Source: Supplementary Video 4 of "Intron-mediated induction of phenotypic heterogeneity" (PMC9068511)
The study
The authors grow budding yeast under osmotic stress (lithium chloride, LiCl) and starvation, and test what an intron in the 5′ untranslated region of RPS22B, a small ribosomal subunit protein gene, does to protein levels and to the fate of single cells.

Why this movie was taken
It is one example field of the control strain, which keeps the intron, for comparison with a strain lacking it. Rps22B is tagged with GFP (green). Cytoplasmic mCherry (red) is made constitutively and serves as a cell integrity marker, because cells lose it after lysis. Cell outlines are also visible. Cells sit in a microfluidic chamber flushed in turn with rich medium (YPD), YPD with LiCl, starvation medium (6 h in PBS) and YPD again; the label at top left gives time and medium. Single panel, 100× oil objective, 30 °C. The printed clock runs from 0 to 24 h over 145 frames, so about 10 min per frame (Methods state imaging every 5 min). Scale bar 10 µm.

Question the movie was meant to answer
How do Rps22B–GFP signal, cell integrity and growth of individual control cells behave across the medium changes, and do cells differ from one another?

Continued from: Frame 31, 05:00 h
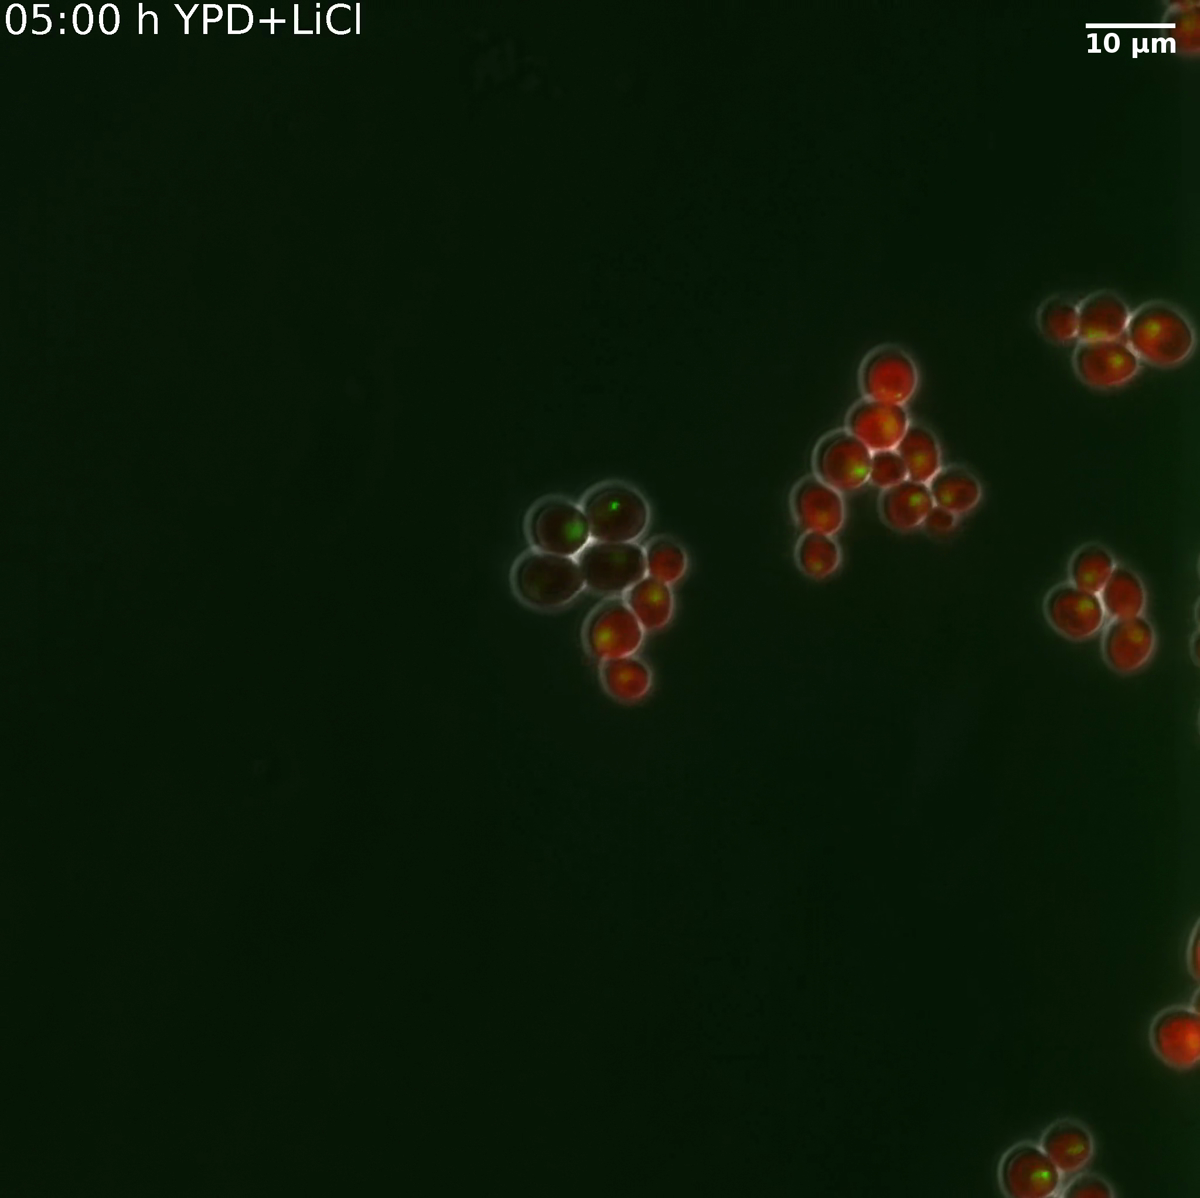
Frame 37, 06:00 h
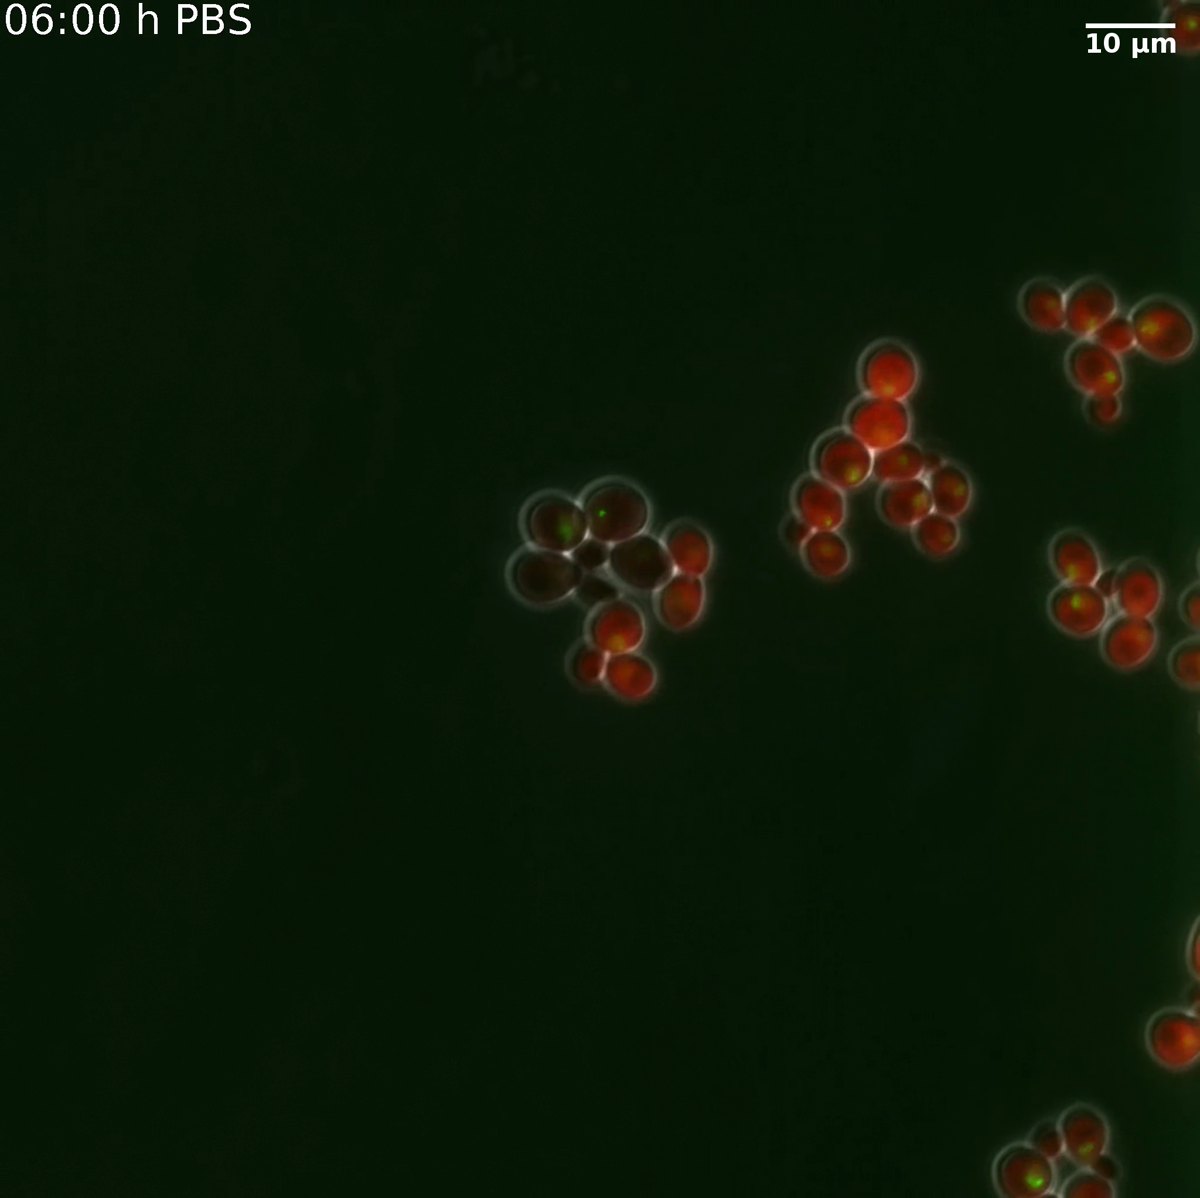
The yeast are still entering new cycles late in LiCl, while their Rps22B–GFP keeps falling. Buds appear between about 05:10 and 05:50 in every group. In the upper-right group one grows from a bump at 05:20 to a distinct bud at 06:00. Two small buds emerge among the mCherry-poor cells, so their earlier unbudded state was a pause, not arrest. In the main cluster, the small bud beside the large mother gains Rps22B–GFP by 05:30, so the compartment is still inherited there. In the group right of it, the daughter's bud begun at about 02:50 stays without a distinct spot to 06:00.

The two uppermost cluster cells, a mother and the bud it began near 02:00, remain unbudded despite strong mCherry, so intact neighbours differ in cycling. One cluster cell disappears after 05:30 without losing mCherry first, probably washed away.

Spot signal per cell area halves between 03:30 and 05:30 and is down about 60% by 06:00, while mCherry holds steady. PBS is labelled only at 06:00, so the fall belongs to LiCl. Reduced Rps22B synthesis with dilution by growth is the simplest reading; in other work the 5′ UTR intron allows strong repression of RPS22B (PMC7732827). Many cells enter PBS with small buds, already past Start; nutrient loss lowers TORC1 and PKA activity, repressing ribosomal protein genes.

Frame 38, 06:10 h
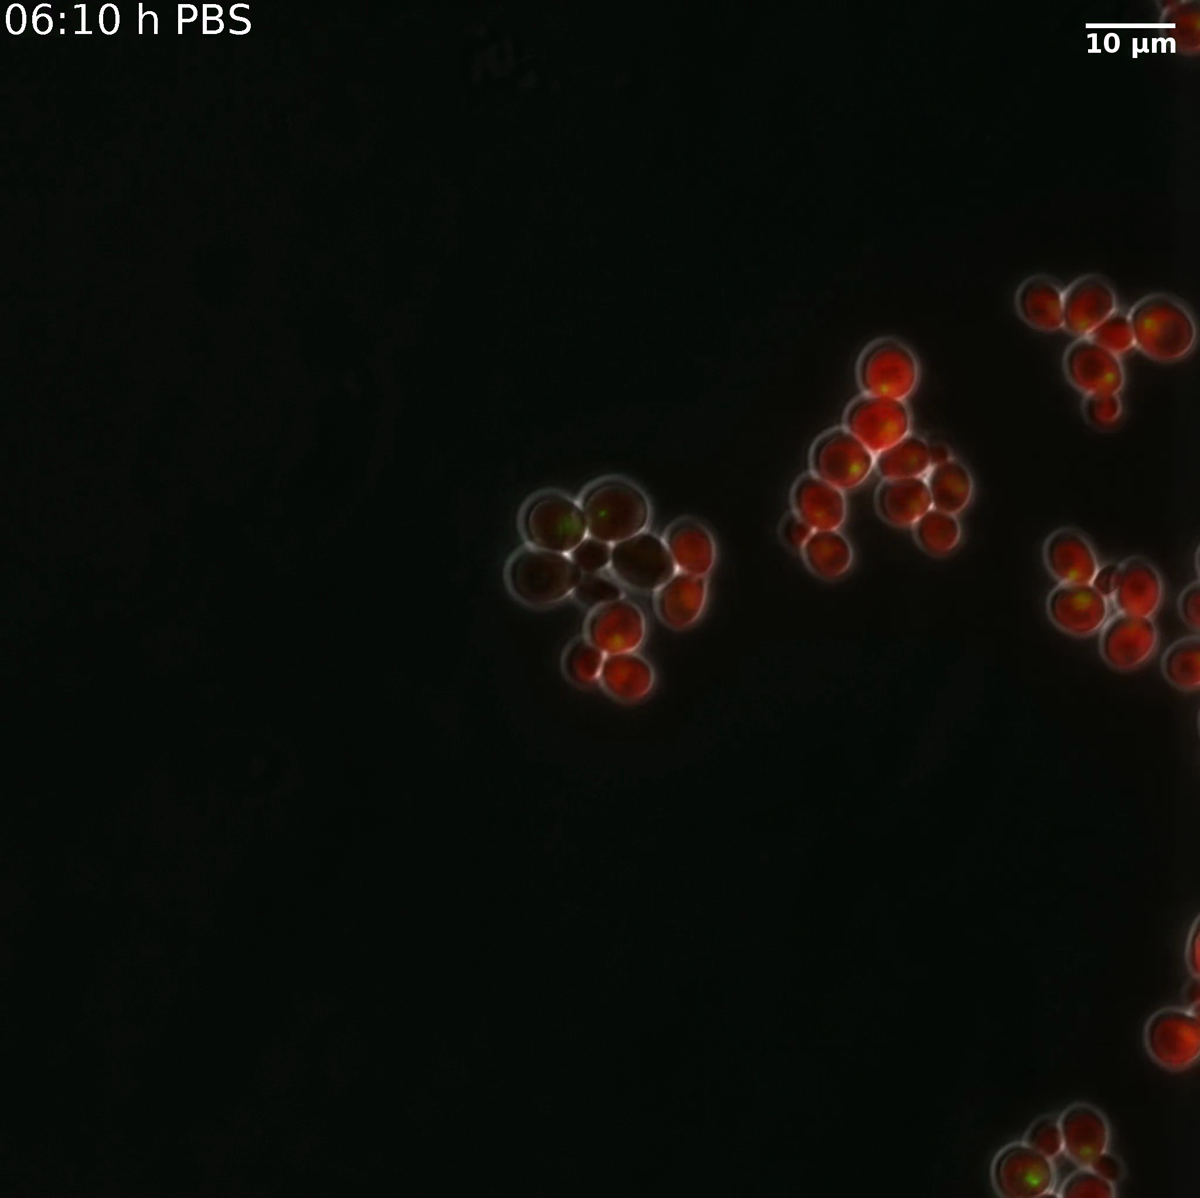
The yeast have now lost their nutrients: the diffuse glow between cells drops sharply within these 10 min. That glow was probably autofluorescence of YPD, so its loss suggests PBS has reached the chamber.

The cells show no clear starvation response yet. They retain mCherry and their outlines, with no obvious swelling as LiCl is removed. The tiny bud on the right arm of the main cluster looks slightly larger, perhaps using internal reserves, while most other buds hardly change. In other work, glucose loss depolarizes actin and sharply reduces translation initiation within minutes, which could stall bud growth, but one interval cannot show that.

Rps22B–GFP still marks compact spots. Several look fainter, continuing the decline already under way in LiCl, but losing the medium's glow and shifting focus could contribute, so this interval alone is not evidence of protein loss.

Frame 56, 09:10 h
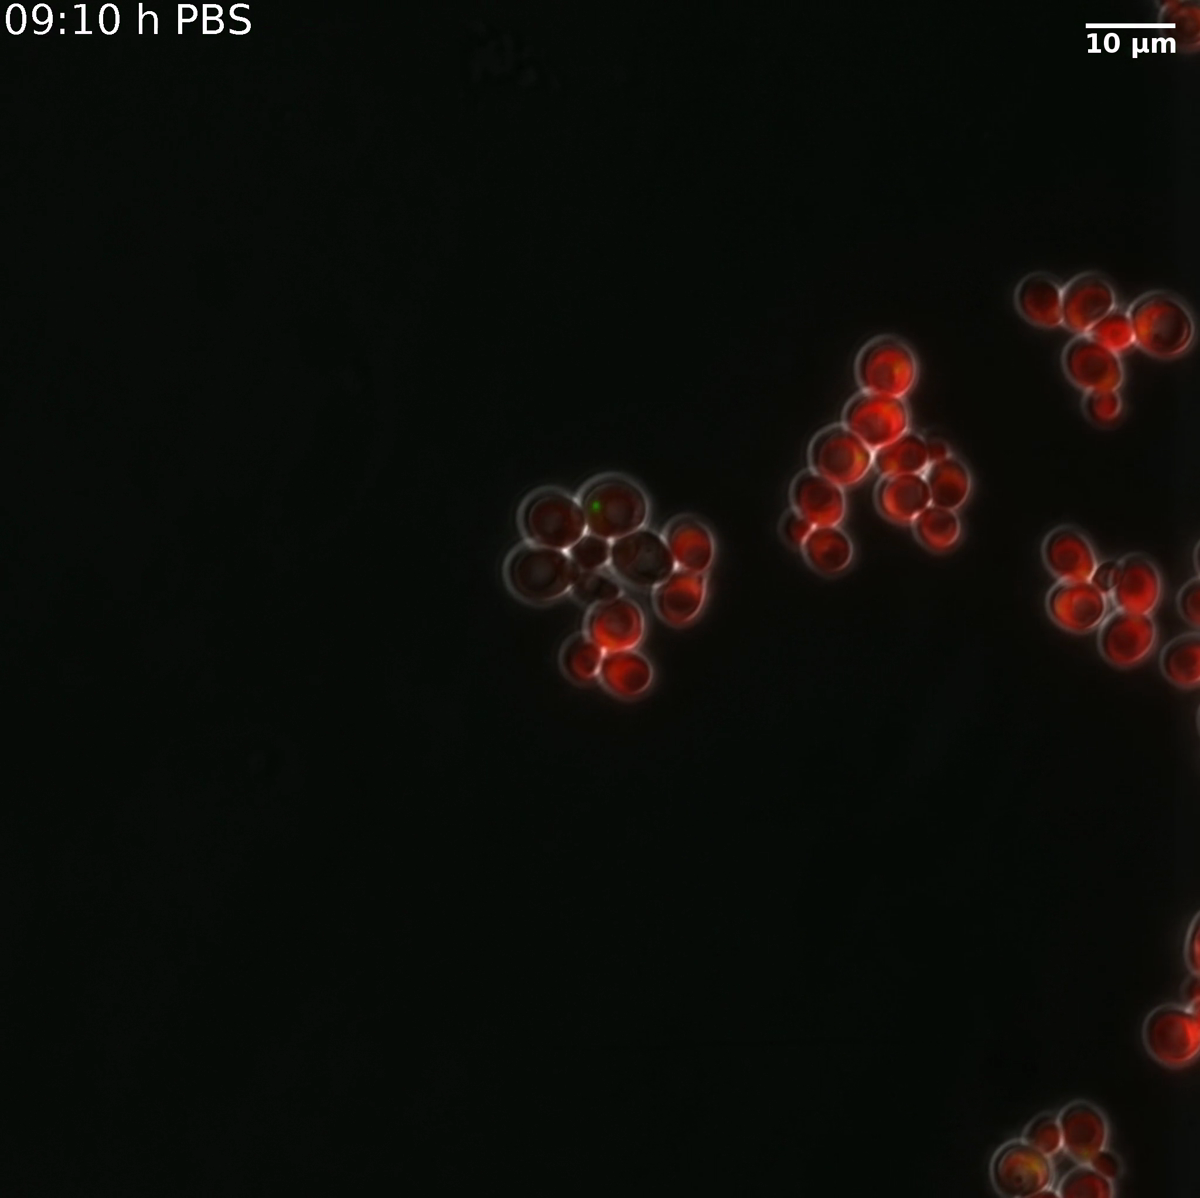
The yeast have stopped proliferating in PBS. For three hours no new buds appear and existing small buds, including the tiny one on the main cluster's right arm, stay about the same size. Arrest therefore catches cells wherever they are in the cycle, not just unbudded in G1, probably because they lack the energy and translation to continue.

Rps22B–GFP spots fade steadily in most cells: spot signal per cell area is a little over half its 06:00 value by 06:50 and about a quarter by 09:10. One mCherry-poor cell keeps a distinct spot to 09:10, while the bright cell at the lower edge is left with dimmer, more diffuse signal. In other work, starvation lowers TORC1 activity, cutting rRNA and ribosomal protein synthesis and shrinking the nucleolus. Degradation or dispersal of Rps22B could explain the fading, but glucose loss also acidifies the cytosol (PMC6516148), which dims GFP more than mCherry.

mCherry does not fall with it: it rises by about a fifth to 08:30, perhaps as existing protein matures or is concentrated in a smaller cytosol, so no lysis is evident. Dark, round mCherry-free areas become clearer in several cells, probably enlarged or fused vacuoles, as starved yeast often form while recycling their contents.

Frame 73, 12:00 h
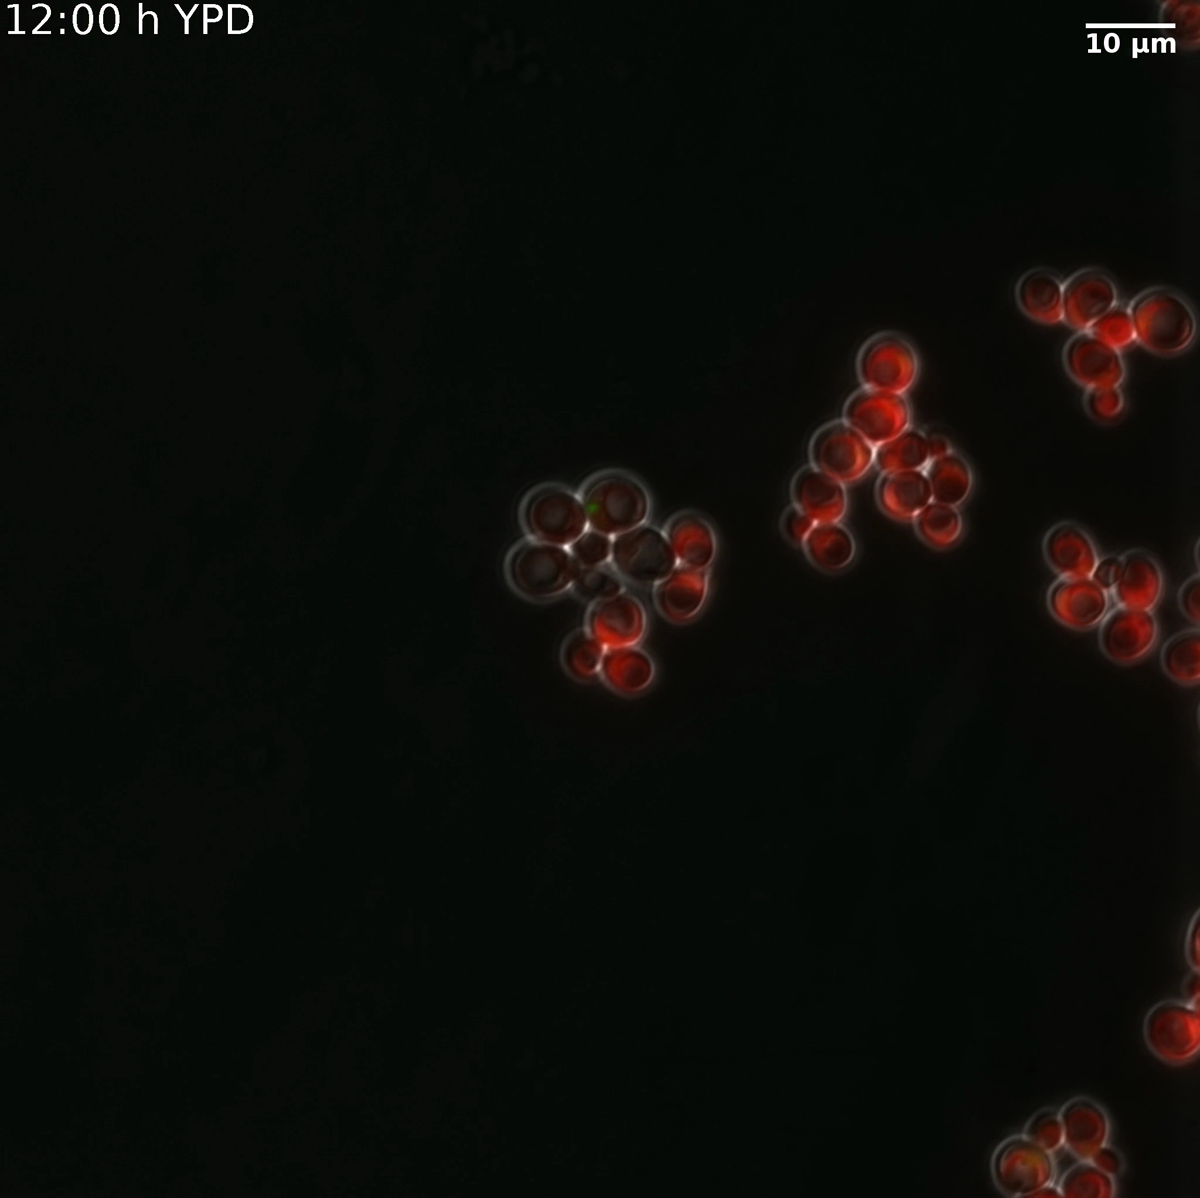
The yeast hold their arrest through the rest of the starvation period: in nearly three more hours, no cell adds a bud and the existing small buds stay the same size. The arrest is stable even in cells caught partway through budding, with intact outlines and retained mCherry giving no sign of lysis. mCherry dims gradually by about 14%, unlike the abrupt loss expected on rupture; with little new protein made, slow turnover or bleaching would probably not be replaced.

Rps22B–GFP keeps falling rather than levelling off: spot signal per cell area drops by a further 60% or so, and most spots are barely visible by 12:00. Continued degradation, dispersal or acid quenching without resynthesis would each fit, with some bleaching possible. The same mCherry-poor cell still keeps a compact spot, now a little weaker, and the bright cell at the lower edge keeps diffuse signal, so cells differ in what they retain.

The label reads YPD, but the medium's glow has not returned. Nutrients have probably not arrived yet, making this the end-of-starvation baseline; only regrowth will show which cells remain able to divide.

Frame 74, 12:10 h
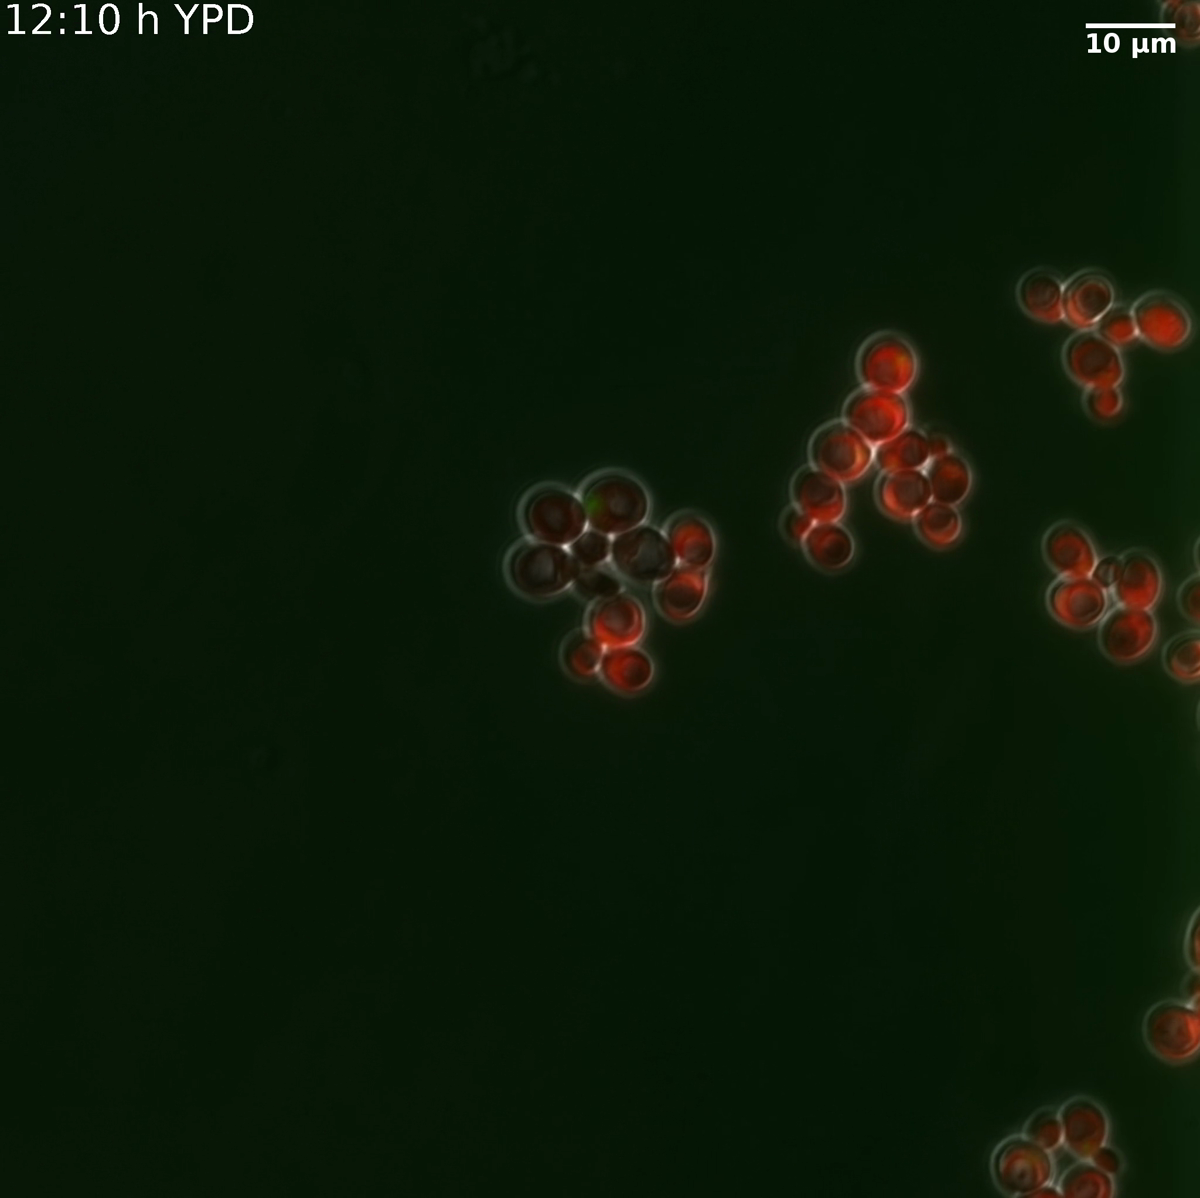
The yeast have food again but have not visibly restarted growth. The diffuse glow between cells returns within these 10 min, so YPD has very probably reached the chamber. No new bud appears, and the arrested buds, including the one on the main cluster's right arm, are not clearly larger. In other work, glucose reactivates PKA and TORC1 within minutes and ribosomal protein genes are induced early, but cells must rebuild translation and biomass before buds resume.

Rps22B–GFP shows no general recovery. A few mCherry-positive cells look slightly greater in GFP, including spots in the main cluster, but rising cytosolic pH could brighten existing GFP without synthesis. The spot in the mCherry-poor cell persists, more blurred.

Cells retain mCherry, so no lysis is complete. One mother in the upper-right group, however, has changed abruptly: its rim has sharpened and a pale, ring-like interior stands out, which its neighbour does not show as strongly. This may be an early injury as nutrients return, though those cells also shifted slightly and focus could add to it.

